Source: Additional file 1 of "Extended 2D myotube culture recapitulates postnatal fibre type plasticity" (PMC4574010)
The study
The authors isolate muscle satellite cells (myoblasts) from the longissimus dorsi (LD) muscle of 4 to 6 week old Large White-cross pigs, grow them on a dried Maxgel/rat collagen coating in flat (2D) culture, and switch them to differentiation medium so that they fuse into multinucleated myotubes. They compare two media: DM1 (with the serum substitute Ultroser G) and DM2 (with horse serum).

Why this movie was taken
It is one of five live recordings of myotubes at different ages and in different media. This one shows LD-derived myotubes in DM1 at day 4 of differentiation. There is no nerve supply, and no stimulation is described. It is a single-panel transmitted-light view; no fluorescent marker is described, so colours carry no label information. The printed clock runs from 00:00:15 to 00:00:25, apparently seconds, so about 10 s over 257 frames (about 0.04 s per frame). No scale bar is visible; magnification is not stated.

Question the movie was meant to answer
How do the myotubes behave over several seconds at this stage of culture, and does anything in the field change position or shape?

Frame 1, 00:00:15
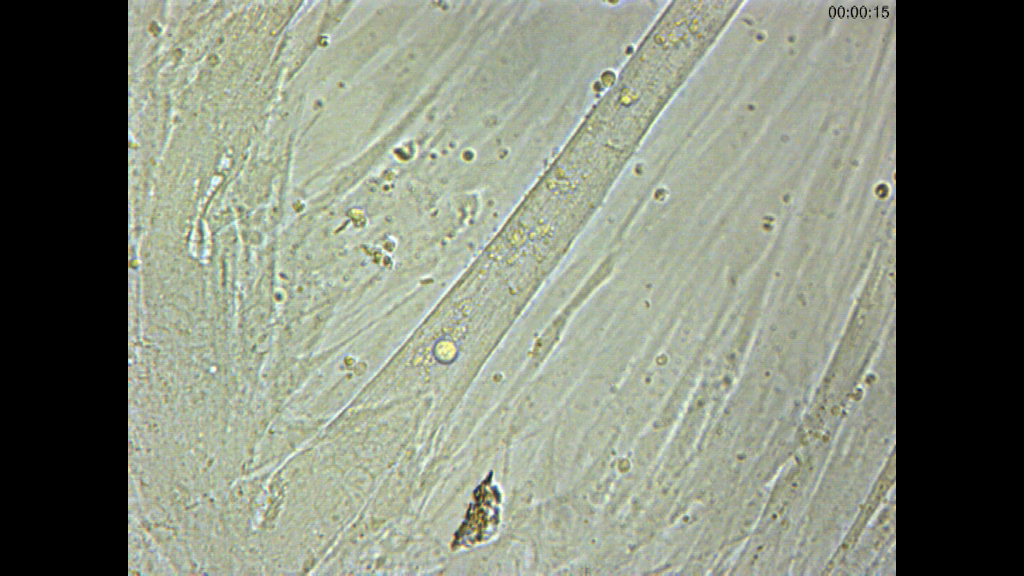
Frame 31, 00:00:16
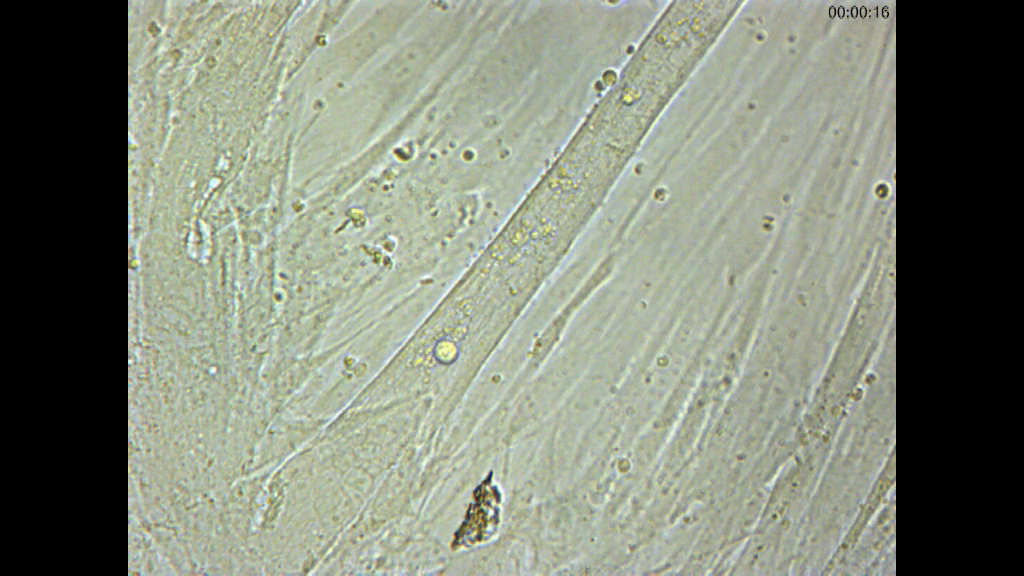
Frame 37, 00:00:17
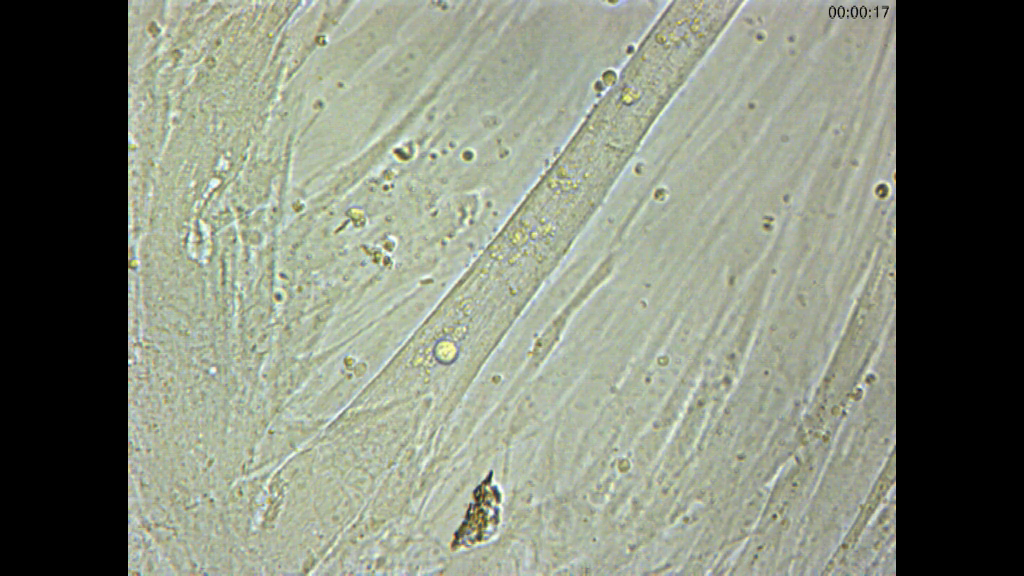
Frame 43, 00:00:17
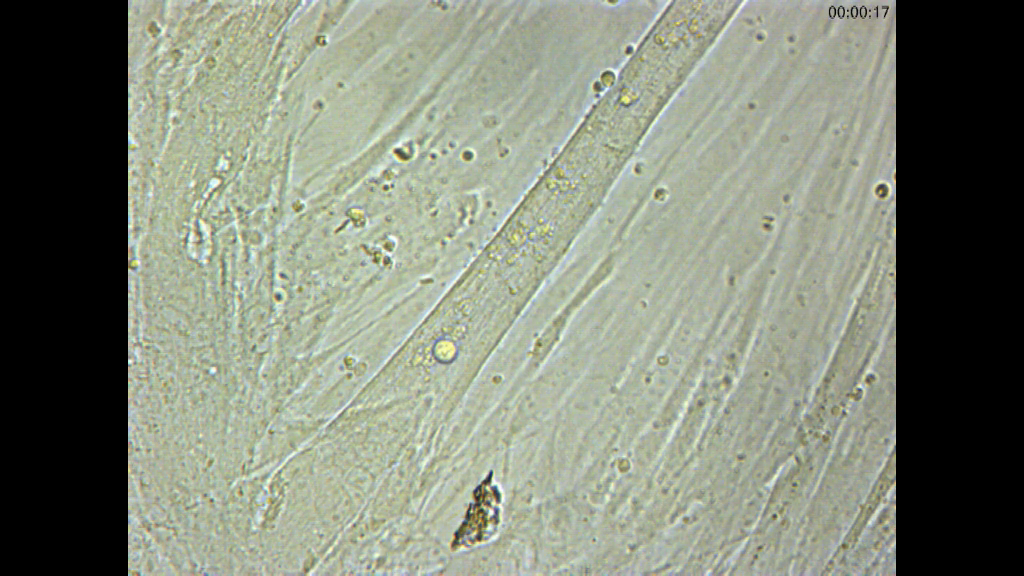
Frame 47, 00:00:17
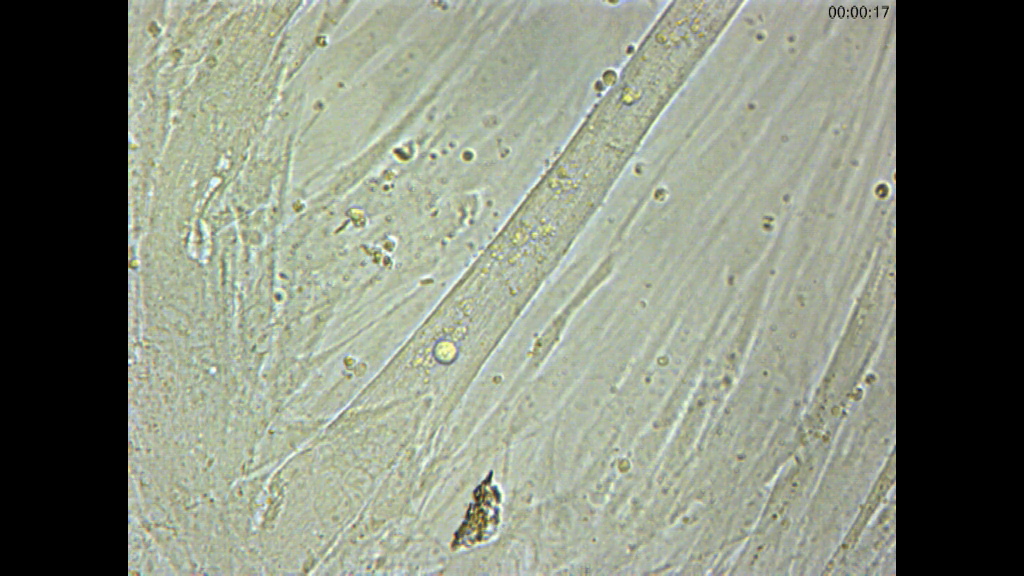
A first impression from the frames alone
Two contractile units at different rates, with most slow twitches starting as the fast myotube lengthens. Seen: the myotube beats about three to four times per second and the sheet about once. Most sheet onsets that could be placed in the myotube cycle (near frames 47, 104, 132, 158, 184, 209 and 257) fall when the myotube is lengthening or lengthened. The onset near frame 74 falls in its shortened phase. Many myotube beats have no sheet response. Inference: this could be partial coupling, such as an oscillator answering only some inputs through a junction or unfinished fusion. It could also be mechanical: the sheet's pull, carried through the layer, may help extend the myotube. A near-integer rate ratio between independent pacemakers would also hold phase for a while, and with few events this could be chance.

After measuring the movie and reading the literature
Two muscle patches beat at different rates
In a nerve-free pig muscle culture, one large muscle cell twitches about 3.5 times a second while a sheet nearby twitches about once a second; nine of ten slow twitches rose while the fast cell was lengthening, but two ways of testing this disagree and ten events cannot show whether the two are linked.

What cannot be settled comes first: no voltage, calcium or blocker data exist, and the phase claim rests on ten events in one 10 s movie, so whether these two patches are linked is untested.

What is seen is simple. With repeated frames removed, the movie holds 107 camera images, about ten per second. A large myotube shortens and lengthens about 3.5 times a second; a granular sheet to its left twitches sharply about once a second and relaxes slowly. Each moves as one unit, and the cells between barely move. Most myotube beats have no sheet twitch.

Do sheet twitches prefer one part of the myotube's cycle? Two tests disagree. Across the steepest part of each sheet twitch, the myotube is lengthening in 9 of 10; the exception, near frame 74, is the one the reader named. Independent units reach this in 0.9% of simulations, biased units in 12-33%, and sliding the events along the record matches it at 2.8% of positions. However, the pattern was noticed in these same data and the phase was not chosen beforehand. On a continuous phase scale the onsets are scattered (R 0.33-0.45, Rayleigh p 0.14-0.34), and 3.0-4.3 myotube beats pass per sheet twitch. Simulated tight locking gives R near 0.78; independence gives up to 0.49. Tight locking is therefore unlikely, while weak bias remains possible.

Mechanics is a poor explanation. Sheet-linked motion falls to a few hundredths of a pixel in the gap, against about one pixel in the myotube, and mean myotube length does not depend on the sheet's state. A tiny motion of the quiet sheet with the myotube (about 1.4% of a sheet beat) may be transmission or leakage from drift subtraction. The rate ratio, about 3.65, is not near an integer.

The sister movies show both extremes. On day 9, two myotubes beat at about 1.0 and 1.25 s intervals with no phase preference (R 0.21); on day 8, two beat together in 50 of 50 beats. Days 27 and 60 do not test the question.

The source reports regular spontaneous contractions, earlier and stronger in DM1, but none of its five figures plots them. Electrode-array work in rat and mouse already describes nerve-free myotubes that fire separately, are coupled through unfinished fusion, or synchronise with age.

I favour two unlinked pacemakers (about 65%) over weak electrical coupling (about 25%). Minutes of fast voltage or calcium imaging, with a gap-junction blocker or a cut between the patches, would decide.

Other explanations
1. Weak coupling through unfinished fusion or a junction, biasing sheet onset: about 25%. For: 9/10 events (a check likelihoods); unfinished fusion is proposed for rat cultures (PMC5095645); day-8 synchrony. Against: no significant concentration on the continuous scale, non-integer ratio. An ideal 10-event Rayleigh test has power 0.91 at kappa 2 but 0.42 at kappa 1, before phase-measurement blur, so a weak bias is not excluded.
2. Mechanical help, the sheet's pull extending the myotube: about 4%. Against: sheet-linked motion falls from about 0.4-0.7 px per SD in the sheet to about 0.02-0.08 px in the gap at x=400-500 on the upper rows, against about 1 px for the myotube; mean myotube length is the same in sheet-active and quiet times (0.20 +/- 0.59 versus -0.34 +/- 0.49). For: in the other direction, quiet-sheet residuals follow the myotube (r=0.40) at about 1.4% of a sheet beat, which may be tiny transmission or leakage from drift subtraction.
3. Near-integer rate ratio holding phase: about 3%. Against: the ratio is about 3.65, about a third of a cycle per sheet beat.
4. Repeated-frame artefact: about 3%. Both units are read from the same images, so repeats cannot reorder them, but fitted phases do change with the time base.

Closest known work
Nearest: PMC5095645 (opened, passages). Nerve-free rat myotubes at 3-14 days; most cultures fired concomitant bursts and showed subthreshold potentials, explained by electrical coupling through unfinished fusion; it cites planar-array work (Langhammer et al.) concluding myotubes become electrically independent. Same: spontaneous, aneural, coupling versus independence. Differs: rat, electrical, no fast/slow pair with contraction phases.
PMC6190753 (opened, passages): mouse myotubes on a dense array; electrodes fired somewhat randomly relative to one another at day 19, some sparse and some tonic, and were synchronised by day 31. Same: mixed rates early. Differs: mouse, electrical, no contraction phase.
PMC4574010 (opened): the source.
Langhammer et al. was seen only as cited; a check did not find it.
Left as new: rates and relative timing for one pair of contracting units in pig culture, a new example rather than a new principle.

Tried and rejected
- Raw 25 fps analysis: most frames are repeats, so the 107 distinct images were used.
- Tight phase locking: not supported.
- Mechanical pull: sheet-linked motion nearly vanishes across the gap.
- Integer-ratio phase holding: ratio about 3.65.
- Even-spaced time base: still no significant concentration, but phases differ and a 7 Hz myotube is not strictly excluded.
- Myotube beat length changed by sheet onset: no significant difference (p=0.15).
- First bias simulation: aimed the bias near full length; replaced by a check.
- Days 27 and 60 as tests: no two separately timed units.

